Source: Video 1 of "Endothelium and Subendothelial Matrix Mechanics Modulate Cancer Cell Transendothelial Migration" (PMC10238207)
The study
The authors culture human umbilical vein endothelial cells (HUVECs) as a monolayer on a thin collagen I gel, and study forces between endothelium, underlying matrix and breast cancer cells (MDA-MB-231) added on top. They vary the gel, the culture time and endothelial RhoA.

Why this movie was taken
It compares the endothelial monolayer across conditions. Left column, red: collagen fibres (TAMRA dye). Right column, yellow: endothelial cell junctions (CD31 antibody). No tumour cell channel is shown. Rows from top: Control (2.5 mg/mL collagen set at 37 °C, cells grown 48 h); Cnt_3day (same gel, 72 h); HCC (high collagen content, 6 mg/mL, 37 °C); Porous (2.5 mg/mL, set at 20 °C); RhoA (taken to be RhoA siRNA knockdown in the endothelial cells, on control gel). Confocal images; 10 frames, printed clock 0 to 45 min. Scale bars 20 µm; the bars differ in length between rows, so magnification is not identical.

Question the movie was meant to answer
What do the endothelial cell junctions look like over time in each condition, and is the monolayer continuous or interrupted?

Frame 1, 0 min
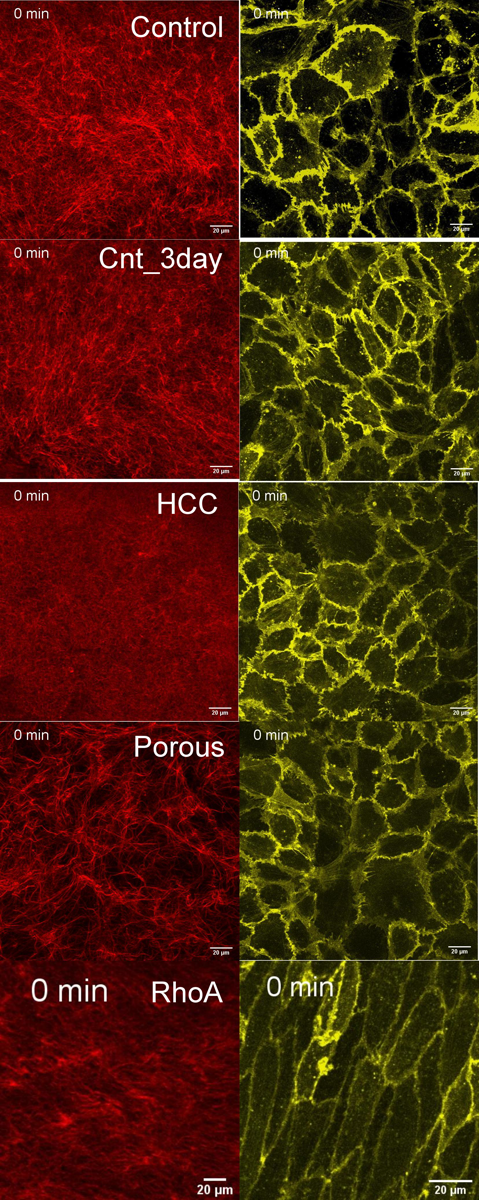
Endothelial cells line vessels as a single sheet, sealed by junctions where CD31 on one cell binds CD31 on its neighbour, alongside VE-cadherin. Inside, RhoA drives actomyosin contraction, which pulls on these junctions and, through integrins, on the collagen below. The sheet's continuity therefore depends on a balance between cell-cell adhesion, contractility and the matrix, and the experiment shifts this balance through gel, culture time and RhoA.

At the start, all five monolayers look largely continuous: CD31 outlines nearly every cell, and most dark areas inside the outlines carry faint signal and puncta, so they are cell bodies. One exception is in control, where a scalloped pocket about 14 by 22 µm beside the largest cell has almost no CD31. It may be a small gap, although the control background is too dark to separate a gap from a dim cell. Control, 3-day, HCC and porous cells form a cobblestone of mixed sizes, with serrated borders and, in places, broad CD31 bands. Such jagged edges probably reflect overlapping membranes or junctions under uneven pull.

HCC collagen is a fine, dense mesh, whereas porous collagen forms thicker bundles with open spaces. RhoA-knockdown cells are elongated and roughly parallel, with thinner, smoother junctions and one bright CD31 clump, consistent with reduced contractility. Their CD31 panel is magnified about twofold, so cell size and border thickness cannot be compared by eye.

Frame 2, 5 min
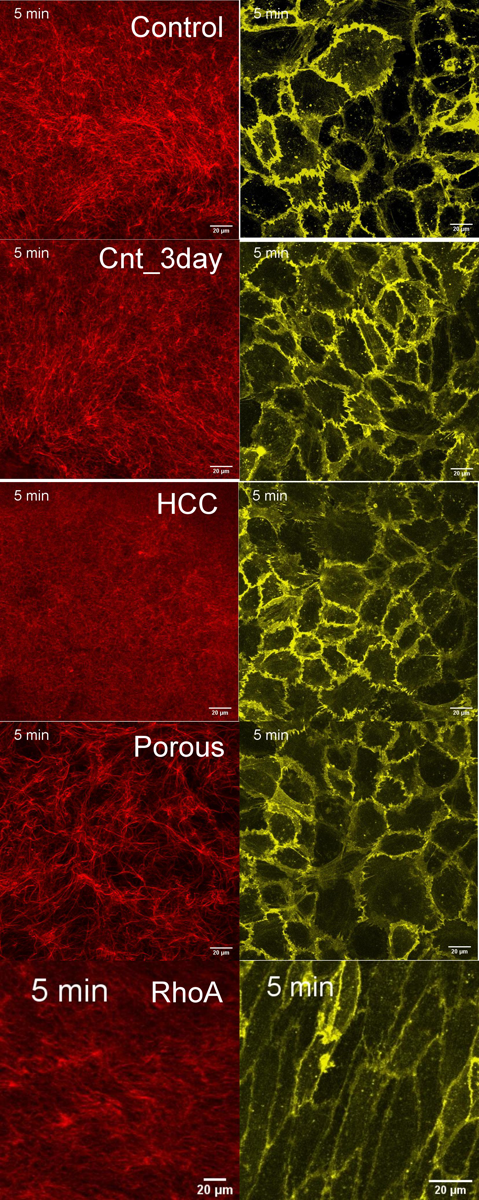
Over these five minutes the endothelial cells remodel their shared borders while the sheets largely hold together. In control, most neighbours keep the same contacts, including the broad serrated border, but individual teeth change shape. This fits small protrusions extending and retracting along a junction that persists, probably driven by actin turnover and fluctuating pull.

The clearest local change is in the 3-day sheet: where CD31 strands spanned narrow dark slits between cells, a dark, sharply bounded oval about 20 µm across now appears. Neighbours may be pulling apart into a small gap, but a cell body entering the focal plane would look similar; persistence will help decide.

HCC and porous cells keep essentially the same arrangement. RhoA-knockdown borders change position and outline while the CD31 clump stays nearly in place, so weak contractility does not mean static cells, although higher magnification exaggerates movement there. Collagen architecture shows no clear change in any gel.

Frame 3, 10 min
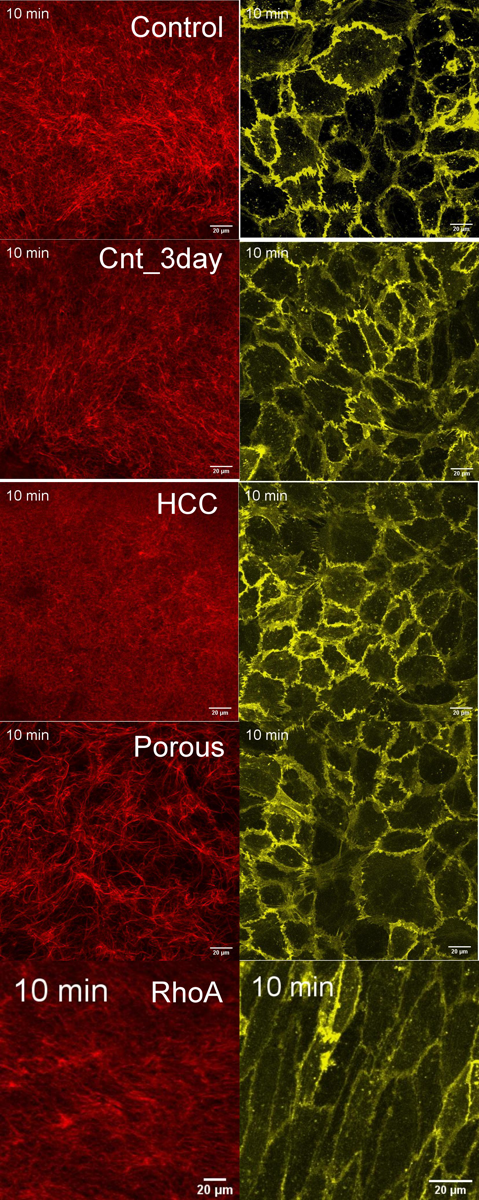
The endothelial cells keep their neighbours but redistribute CD31 along shared borders, so the junctions are being reshaped faster than the sheet rearranges. In control, the broad band flanking one rounded cell narrows and becomes spikier, while the long serrated border persists with its teeth redrawn. Nearby, one short border fades. A broad band probably marks overlapping membranes, so its narrowing would fit one cell sliding back from under its neighbour, although a small focus shift could also thin it.

Two sheets show small candidate openings. In the 3-day sheet, a scalloped dark spot about 3 µm long lies near the dim side, while the dark oval persists with fine CD31 strands beside it. In HCC, a slit about 11 µm long and darker than the surrounding cell bodies opens at the corner of a large spiky cell, as if its edge is drawing back between points that remain attached.

The porous sheet stays continuous, but its collagen has moved together by about 1.6 µm since the start. Shared drift or cells carrying the gel could cause this. RhoA-knockdown cells stay elongated and connected as their borders shift and the CD31 clump changes shape.

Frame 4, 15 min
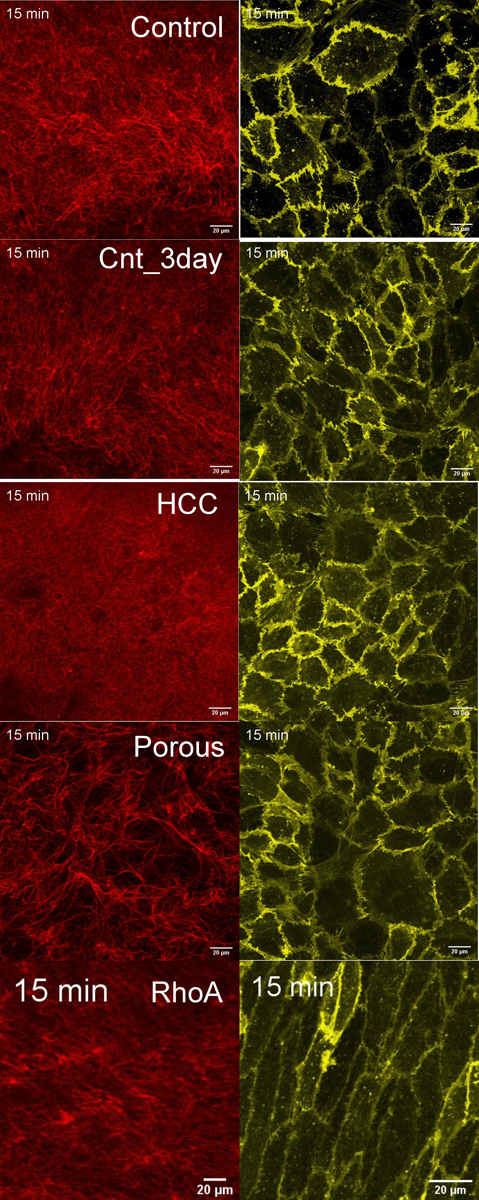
The endothelial cells keep redistributing CD31 along contacts they already share. In control, an oblique border breaks from a fairly solid band into a comb of separate teeth while its ends stay anchored, and the long serrated border below persists. Interdigitating protrusions under pull would produce this without the cells parting.

The 3-day sheet changes most. Within a cluster of small cells, a narrow CD31-outlined profile closes and its borders merge into a bright node, as if neighbours are drawing together over a small cell or a cell end. On the dim side, the dark spot grows to about 10 by 5 µm and falls well below cell-body signal, which makes a real opening more likely. A smaller, fainter dark spot appears at another contact. The oval persists but contains puncta and faint signal like the cell bodies around it, so it is probably covered by cell.

The HCC slit lengthens to about 14 µm. In RhoA-knockdown cells, the CD31 clump thins above into two strands, leaving a compact spot below, and the collagen in that row shifts almost uniformly by about 2.5 µm, which is more like a bodily shift than local pulling. The porous sheet remains continuous while its collagen keeps creeping.

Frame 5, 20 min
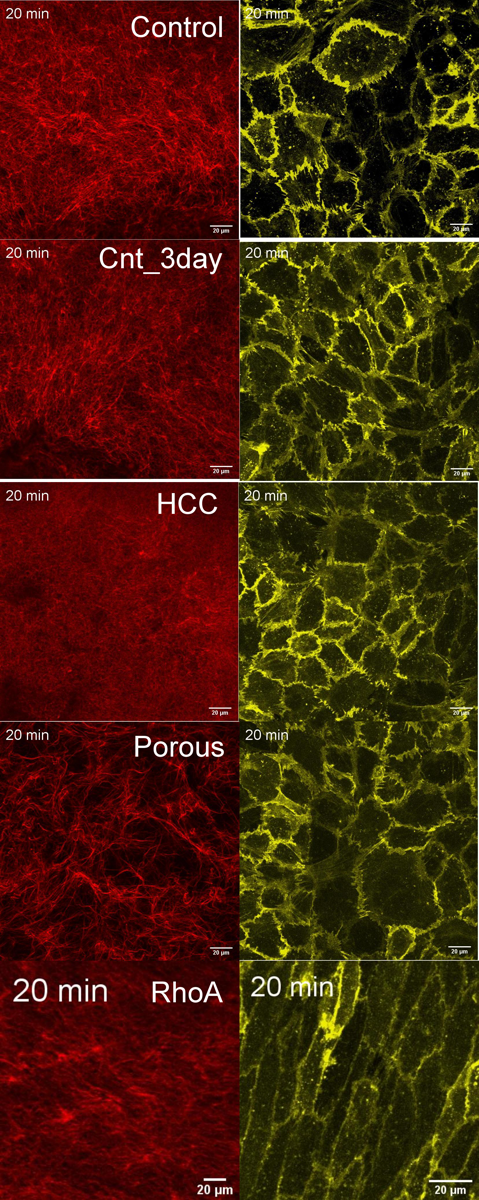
The endothelial cells keep working their junctions, and some contacts become discontinuous while the cells stay neighbours. In control, the comb on the oblique border lengthens into separated teeth, and the short border running down from it breaks from a nearly continuous line into CD31 clusters. Pull across a junction still anchored at discrete points would do this; the control sheet also slides nearly 2 µm in this interval, more than the gel beneath it.

In the 3-day sheet, CD31 at the multicellular node condenses into a compact bright spot while the strand below it and the adjoining outline fade, probably as junctional membrane gathers at that vertex. The ragged dark patch on the dim side grows to roughly 15 by 8 µm, strengthening the case for a small opening there. Fine CD31 strands now cross the dark oval, favouring overlapping or bridged cells over a growing tear.

In RhoA-knockdown cells, narrow dark slits open where several cells meet, a few micrometres long and darker than any cell body, while the clump spreads and brightens again. The HCC slit reaches about 15 by 6 µm. The porous sheet remains continuous, and its collagen has now moved about 3 µm since the start.

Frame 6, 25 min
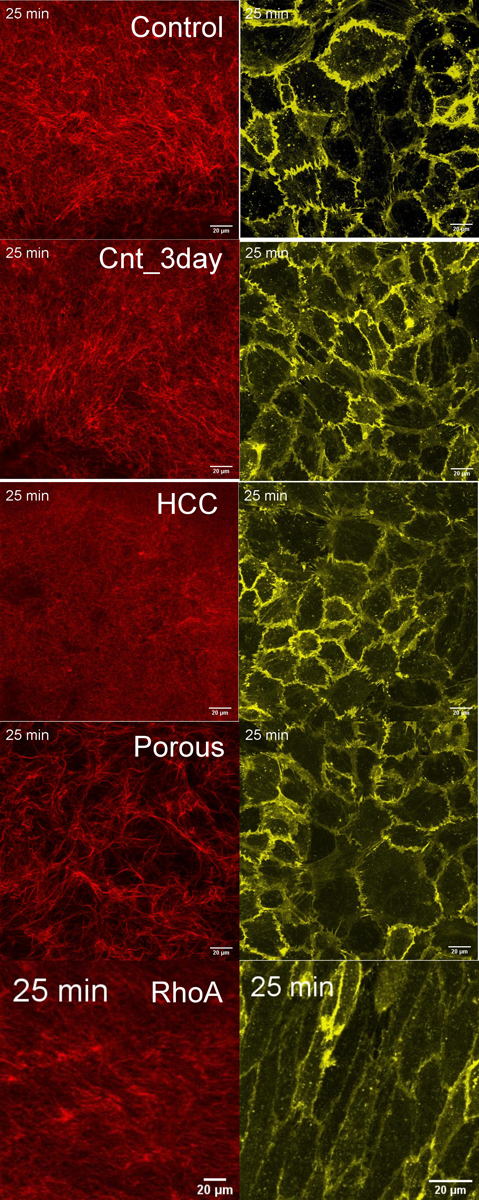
The endothelial cells continue to rework contacts, and small openings appear and shrink while the sheets hold. In the RhoA-knockdown sheet, a diffuse CD31-positive cell end now stands out beside the clump, and dark slits run along its flank and below its tip. The slits fall below cell-body signal and are crossed by fine strands, as if the cell is pulling away from its neighbours but remains attached at threads. The clump narrows again after spreading, so its changes look reversible.

In the 3-day monolayer, CD31 strands divide the dark oval into narrow compartments. Puncta and faint signal inside it match the surrounding cell bodies, so thin or overlapping cells probably cover it. The ragged patch on the dim side is several times darker and hardly grows, so it remains the better candidate for a local opening, though CD31 alone cannot show whether it reaches the collagen. Close by, the bright CD31 node stays compact.

The HCC slit shrinks to about 6 µm, so an edge there has probably spread back. Control cells redraw their teeth along persistent borders. The porous sheet remains continuous while its collagen shifts by nearly another micrometre.

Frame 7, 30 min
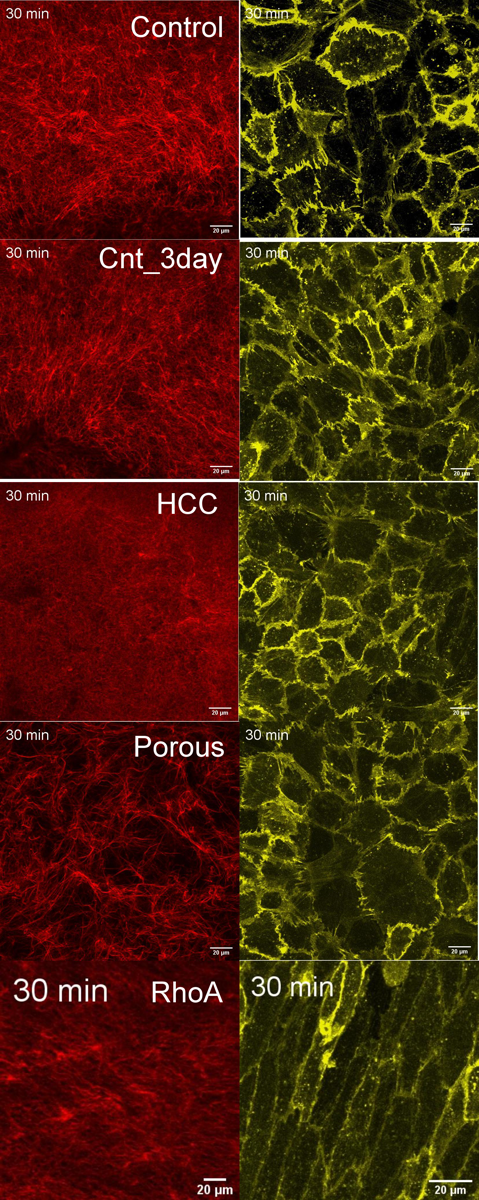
The clearest event is now in the RhoA-knockdown sheet, where a cell edge seems to pull back and leave a possible opening. The diffuse CD31-positive area beside the clump shortens by roughly 10 µm into a compact, rounded, brighter end. Beside and below it, the narrow slits merge into a ragged patch darker than the surrounding cell bodies, about 30 by 9 µm. This fits an overlapping cell process retracting, with its membrane bunching up and its neighbours not yet covering the space. Weakened junctional support, or contractility left after partial knockdown, could be responsible. Gaps also open spontaneously in other HUVEC monolayers, mostly where three or more cells meet (PMC6497229). Collagen brightness and CD31 sharpness in this row hardly change, which argues against a focus jump, but CD31 alone cannot show bare collagen. The clump loosens into a small ring but stays anchored.

The 3-day dim-side patch also grows, to about 12 µm across. In HCC, the first slit has closed, but a new one opens at another corner of the same spiky cell. In the porous sheet, the large cell's serrated border thins into more separate teeth while neighbours stay together. The porous collagen has moved about 4 µm since the start, unevenly across the field, so the gel is partly deforming.

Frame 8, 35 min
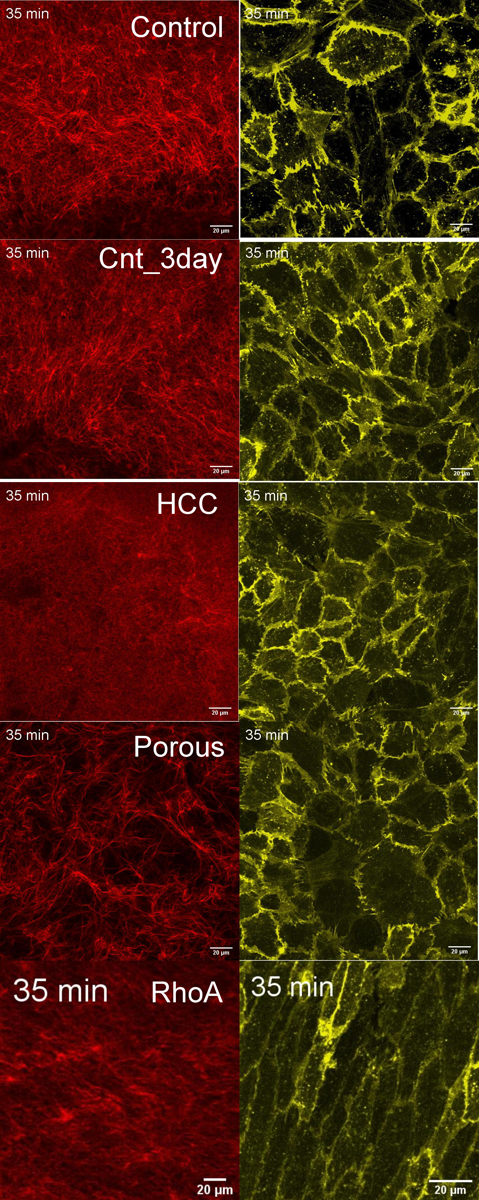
The RhoA-knockdown sheet is resealing: the ragged dark patch beside the clump shrinks from about 150 to 30 µm², leaving narrow slits. The rounded CD31-positive end is still in place but dimmer, and fine CD31 striations now fill the space along its flank. A neighbouring edge has probably spread back over the opening while the retracted end stayed put. In other endothelial monolayers, small actin-driven protrusions close spontaneous gaps in this way by forming new VE-cadherin contacts (PMC7815704). The clump draws out into narrow strands but keeps its bright foot, so that contact remains anchored.

In the 3-day sheet, the patch on the dim side shrinks slightly and becomes more lobed, as if its bordering edges are protruding and retracting. Lower down, CD31 gathers into a brighter star where several borders converge, probably as tension focuses on that vertex. The subdivided oval stays bridged by strands.

Control cells split one short border further into slanted segments while its ends hold, and the band capping a rounded cell thins. The small HCC slit persists beside the spiky cell. In the porous sheet, dark profiles beside the large cell keep their size and match the dimmest cell bodies, so they give no evidence of a new gap.

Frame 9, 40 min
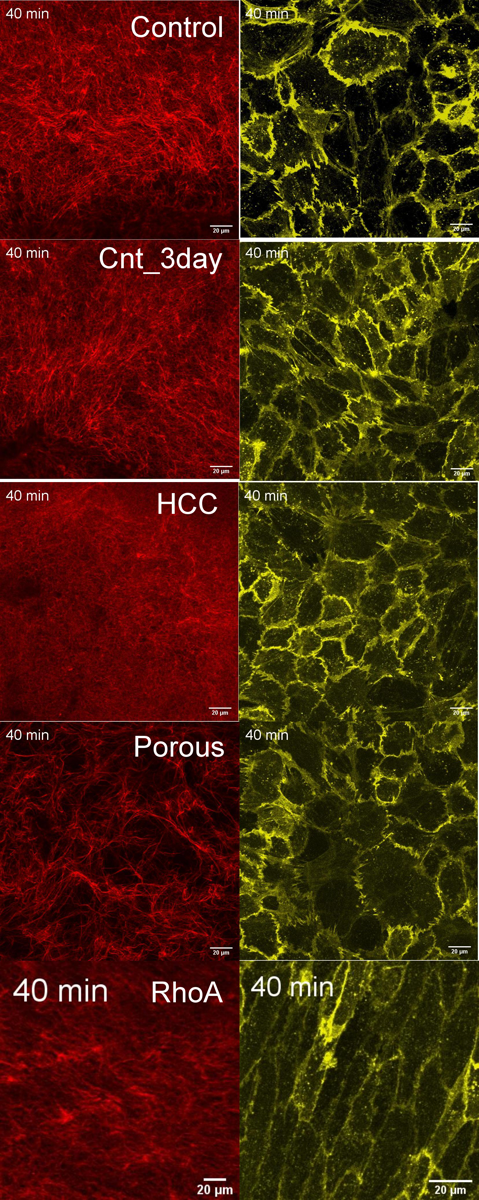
The endothelial cells mostly hold their arrangement, but in HCC the slit at the corner of the large spiky cell widens to about 11 by 7 µm and stays darker than the cell bodies around it. The cell's edge is probably withdrawing between spikes that remain attached, although CD31 cannot show whether the space reaches the gel. Elsewhere in HCC, a broad CD31 band beside one rounded cell stays in place and the serrated borders persist, so these junctions are maintained without being rigid. Collagen strands beneath move by only about 0.2 µm in this interval. The cells therefore hardly shift this dense gel over five minutes, although steady traction would go undetected.

In the RhoA-knockdown sheet, the remaining slits beside the clump close and the rounded end fades to a faint outline, so the opening lasted about 15 to 20 min from first slits to closure. The CD31 clump changes outline again but remains anchored. In the 3-day sheet, the compact node loosens and dims, the oval stays bridged, and the dark patch on the dim side remains the most persistent candidate gap. The porous dark profiles show no sign of spreading. Control junctions keep their serrated pattern.

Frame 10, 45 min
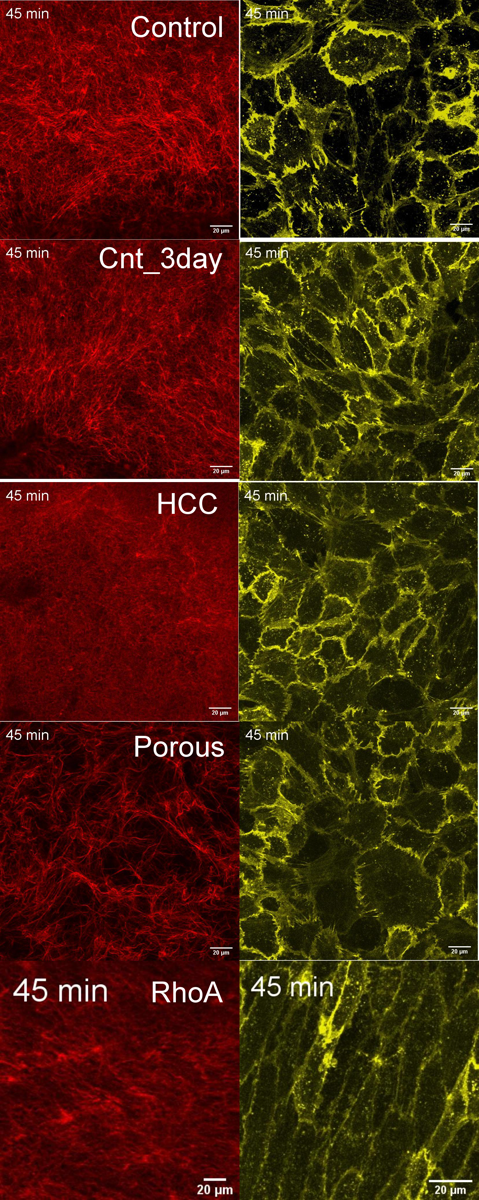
The endothelial cells end the movie still joined as sheets, but two local contacts loosen. In control, the zigzag CD31 border between two lower cells separates into two facing edges several micrometres apart, spanned by a thin CD31 strand. The cells probably retracted while staying tethered at one point, as junctions under uneven pull can do, though a dark cell body between them would look similar. At a nearby vertex, a diffuse band resolves into strands meeting at a bright spot.

In the 3-day sheet, the dim-side patch lengthens to roughly 20 µm, its largest size so far, which makes a small opening more likely. The oval has roughly doubled in length since it appeared, to about 45 µm, but it keeps one clear strand and cell-like signal, so it is an enlarging cell profile rather than a tear. The HCC slit beside the spiky cell persists at about 10 µm.

Porous and RhoA-knockdown sheets remain continuous. Porous collagen ends about 5 µm from where it began, and by uneven amounts, while fibres in the other gels end 2 to 3 µm away. Over 45 minutes, junctions remodel in every condition; any interruptions are small and local, and single fields cannot rank the conditions by gap frequency.

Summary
Endothelial cells form a sheet by joining at CD31- and VE-cadherin-containing borders. RhoA-driven actomyosin pulls on those borders, while the matrix below provides anchorage. Over 45 min, neighbours mostly stayed together while remodelling their contacts, probably through actin-driven protrusion and fluctuating tension.

Control cells redrew the teeth of serrated borders, some opening into combs (15–20 min), and one lower border separated around a tether at 45 min. In the 3-day sheet, a dark oval appeared at 5 min, became strand-bridged (20–25 min) and lengthened while keeping cell-like signal, whereas a ragged, much darker patch grew from 10 min to about 20 µm by 45 min. HCC opened a slit at one corner of a spiky cell (10–25 min) and another at 30–45 min. Porous cells kept their arrangement. RhoA-knockdown cells stayed elongated; slits appeared at 20 min, merged into one opening at 30 min, had mostly closed at 35 min and were closed by 40 min.

Collagen kept its overall architecture but moved: about 5 µm in the porous gel and 2–3 µm in the others by 45 min. The RhoA row shifted almost uniformly, which could be drift; the movement elsewhere was uneven, so some of it is deformation or changing depth. Collagen also dimmed at one edge of the control and 3-day gels by 25 min.

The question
The movie answers partly. CD31 outlines most cells in every condition from 0 to 45 min, so all five monolayers are largely continuous. Control, 3-day, HCC and porous junctions are often serrated and unevenly thick; RhoA-knockdown junctions look thinner and straighter around elongated cells (0 min), although magnification differs.

Interruptions are local candidates: the 3-day patch (10–45 min, strongest), the RhoA-knockdown opening (20–35 min, widest at 30 min), the HCC slits (10–25 and 30–45 min), a control pocket beside the largest cell (from 0 min, shrinking) and the separated control border (45 min). The porous field shows no clear one. CD31 cannot show whether any of these exposes collagen. With one field per condition, the movie cannot establish which treatment produces more gaps.

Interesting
1. The RhoA-knockdown sheet opens and reseals a gap of about 150 µm² within roughly 20 min. Spontaneous gaps occur in other HUVEC sheets, mostly at vertices (PMC6497229), and small lamellipodia can close them (PMC7815704). Resealing despite RhoA loss would suggest that closure depends more on protrusion than on contraction. Confidence is high for the event, low for the cause. Image VE-cadherin and actin at one frame per 20 s, with and without Arp2/3 inhibition, in control and knockdown sheets.

2. RhoA-knockdown cells lie elongated and roughly parallel. Reduced contractility may favour spreading along a shared axis, perhaps guided by collagen. Confidence is high for this field, low for cause. Measure alignment across replicates with control siRNA and siRNA-resistant RhoA rescue, on aligned and random gels.

3. Porous collagen and the cells above it move about 5 µm in the same direction, whereas the control sheet slides about 6 µm over a gel that moves less than 3 µm. A looser gel may be carried along by the cells. Uneven movement supports some true deformation, but shared drift could supply the common part. Confidence in a cellular cause is low to moderate. Record z-stacks with fiducial beads on the glass and in the gel, with and without blebbistatin, plus a cell-free gel.

